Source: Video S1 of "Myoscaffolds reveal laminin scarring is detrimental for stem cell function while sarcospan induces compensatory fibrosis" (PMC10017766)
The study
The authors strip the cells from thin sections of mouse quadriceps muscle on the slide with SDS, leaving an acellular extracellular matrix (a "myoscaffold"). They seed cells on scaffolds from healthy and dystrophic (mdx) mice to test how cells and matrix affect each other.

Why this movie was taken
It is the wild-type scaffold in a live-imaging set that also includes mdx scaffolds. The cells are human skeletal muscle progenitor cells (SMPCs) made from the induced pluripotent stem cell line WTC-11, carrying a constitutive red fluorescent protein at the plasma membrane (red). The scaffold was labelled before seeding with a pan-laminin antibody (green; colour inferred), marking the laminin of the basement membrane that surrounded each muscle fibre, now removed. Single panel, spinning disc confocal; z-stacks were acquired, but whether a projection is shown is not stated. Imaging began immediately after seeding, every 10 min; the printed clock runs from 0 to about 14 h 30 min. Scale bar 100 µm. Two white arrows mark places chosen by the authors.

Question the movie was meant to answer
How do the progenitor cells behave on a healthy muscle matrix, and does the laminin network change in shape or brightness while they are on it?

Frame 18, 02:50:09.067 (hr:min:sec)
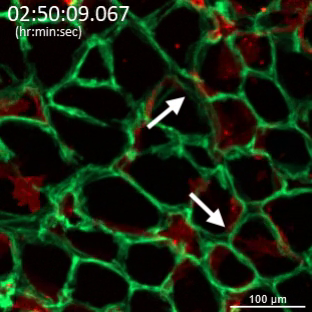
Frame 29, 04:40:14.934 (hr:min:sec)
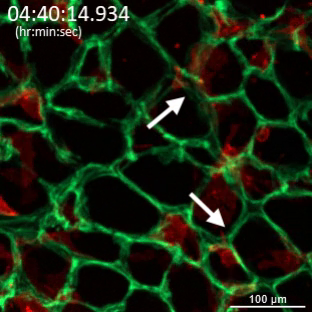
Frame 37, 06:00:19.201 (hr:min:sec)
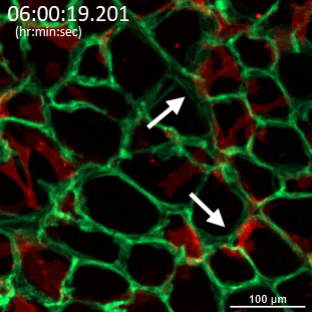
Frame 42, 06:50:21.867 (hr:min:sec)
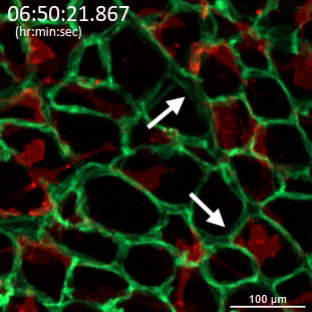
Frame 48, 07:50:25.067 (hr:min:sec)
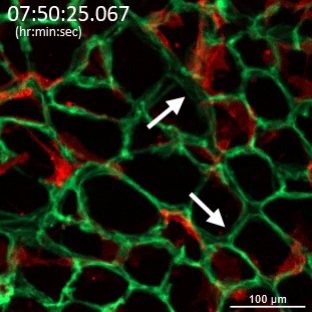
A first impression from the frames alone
One basement membrane wall is bent in opposite directions as membrane moves from one face to the other. The wall leans and folds inward while a cell spans the lumen (03:40-04:20), dents again at 05:10, rounds out by 05:40-05:50, then bulges outward from 06:10 to 06:50 when a cell lies in the neighbouring profile. The sign of bending follows the occupied side, so it acts as an in-place force sensor. Established knowledge: myogenic cells bind laminin through integrins and dystroglycan and contract by actomyosin. Inference: the wall is an elastic sheet loaded reversibly from either face.

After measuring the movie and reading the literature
Muscle matrix wall bends both ways under cells
In one movie, one thin wall of emptied muscle matrix bent first toward the space on one side and then toward the other as cell membrane shifted between its faces, but over the rest of the movie the side holding the cell did not predict the bend of that wall.

The tests that would settle cause were not possible: no relaxed or ablated cell, no myosin or adhesion block, no cell-free movie. And one test came out against the reader: over the rest of the movie, this wall does not obey its occupied face. Outside frames 23-44 the correlation is zero, at 80-82 the wall bulges away from the brighter face, at 55-59 it is still displaced with no cell near, and both automatic sites near it fail the two-way sign test.

The bending itself is real. In green alone the wall below the lower arrow is straight at first, kinks inward at 25-27, is dented at 31-32 and bulges outward at 36-42. Relative to its ends it sits at +2.8 px in frame 1, -0.6 in 25-27, +7.6 in 38-42 and +2.9 in frame 88, at 1.33 µm per pixel. Drift and colour bleed are too small to explain it. In the reader's window, position correlates with the face carrying more membrane (0.72-0.85), and over the whole movie at 0.4, shift p 0.024. This is one wall and one reversal.

A sample of 58 sites in this movie shows the wider pattern. Walls lean toward the cell at 51 of 58, median rho 0.33, and more strongly when the red windows cannot follow the wall. Large steps are 5.2% of intervals with cells and 0.6% without. In the three mdx movies the bias is weaker. Two-way bending with the sign following the face occurs at 8 of 21 two-way sites here against 2.6 expected, but 6/26, 2/12 and 2/15 elsewhere, and 0/26, 1/12, 1/15 on a stricter count; one mdx movie is at chance. By eye only one of the eight here is convincing, so these counts are upper figures.

The simplest account is cell traction on a compliant sheet, with other pulls in the network contributing. What is seen is position and membrane; motor, receptor and elasticity are inferred. The force-sensor claim is not supported.

The source paper already says that contracting projections deform the scaffold, and cites this movie's arrows for stretching of basement membrane. Figs 1-3 and Supplementary Fig. 1 plot cell motion, laminin, stiffness and adhesion, not wall shape. Pulling of acellular basement membrane by fibroblasts (PMC5640679) and stretch with recoil (PMC6414652) are known. What is left is small: one wall loaded in turn from its two faces and back at its start position at the end.

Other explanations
1. Tension from farther cells or neighbouring walls. For: no relation outside 23-44; at 80-82 a cell lies farther right in the neighbour. Against: the bend is local and in step with the face in 23-42. About 30% as main cause of the reversal.
2. Pushing by a cell on the opposite face. For: outward motion starts at 33-35 with the oval face brighter. Against: walls in this movie lean toward the cell, also with space-fixed windows; red is on both faces by 35-36. About 9%.
3. Drift, focus, or tilt of the wall out of plane. Against: chord-relative measurement, small drift, large steps commoner with cells. Tilt cannot be excluded: no z information. About 5%.
4. Red bleed into green. Against: subtraction changes nothing, green alone shows it. About 1%.
5. Permanent remodelling. For: residual +4.2 px at 55-59. Against: +2.9 px at frame 88. The residual may equally be slow recovery.

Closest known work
Nearest: PMC10017766 (opened), the source: contraction deforms basement membrane in this movie. Left as new: only the reversal on one wall, its return by the last frame, and the measured bias of walls toward cells.
PMC5640679 (opened): fibroblasts pull decellularized mouse mesentery basement membrane toward themselves in time-lapse; blebbistatin blocks hole widening. Differs: fibroblasts, gap widening, no alternation of one wall.
PMC6414652 (opened): migrating cells stretch synthetic fibre matrices, which recoil on adhesion failure. Differs: synthetic fibres, no two-faced wall.
PMC12557527 (opened): calibrated suspended fibres as force readout. Differs: engineered, calibrated.
PMC8394122 (opened): myosin II traction by acini with basement membrane, on elastic substrate. PMC9311603 and PMC11143963, opened: cells on decellularized muscle; no deformation in the searched passages. PMC8070162 seen as abstract only.

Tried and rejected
Narrow strip trace failed (NaN); widened in a check. A second wall gave rho 0.18, no significant relation. By-eye check of the 8 automatic reversals in this movie: one (277,170) looks convincing; two of the eight use the frame-1 rest position as one of the two bends (196,242; 229,236); one is a free-ended strand (118,92); in others the tracker may switch between strands or leave the wall (196,147; 220,66; 278,70) or the shift is small (263,100). So 8/21 is an upper figure, and sites can share one wall, which makes the p-values optimistic. Lag analysis gave no clear lead or lag. Wild-type versus mdx mobility was not interpreted: one field each, different cell density and stage.

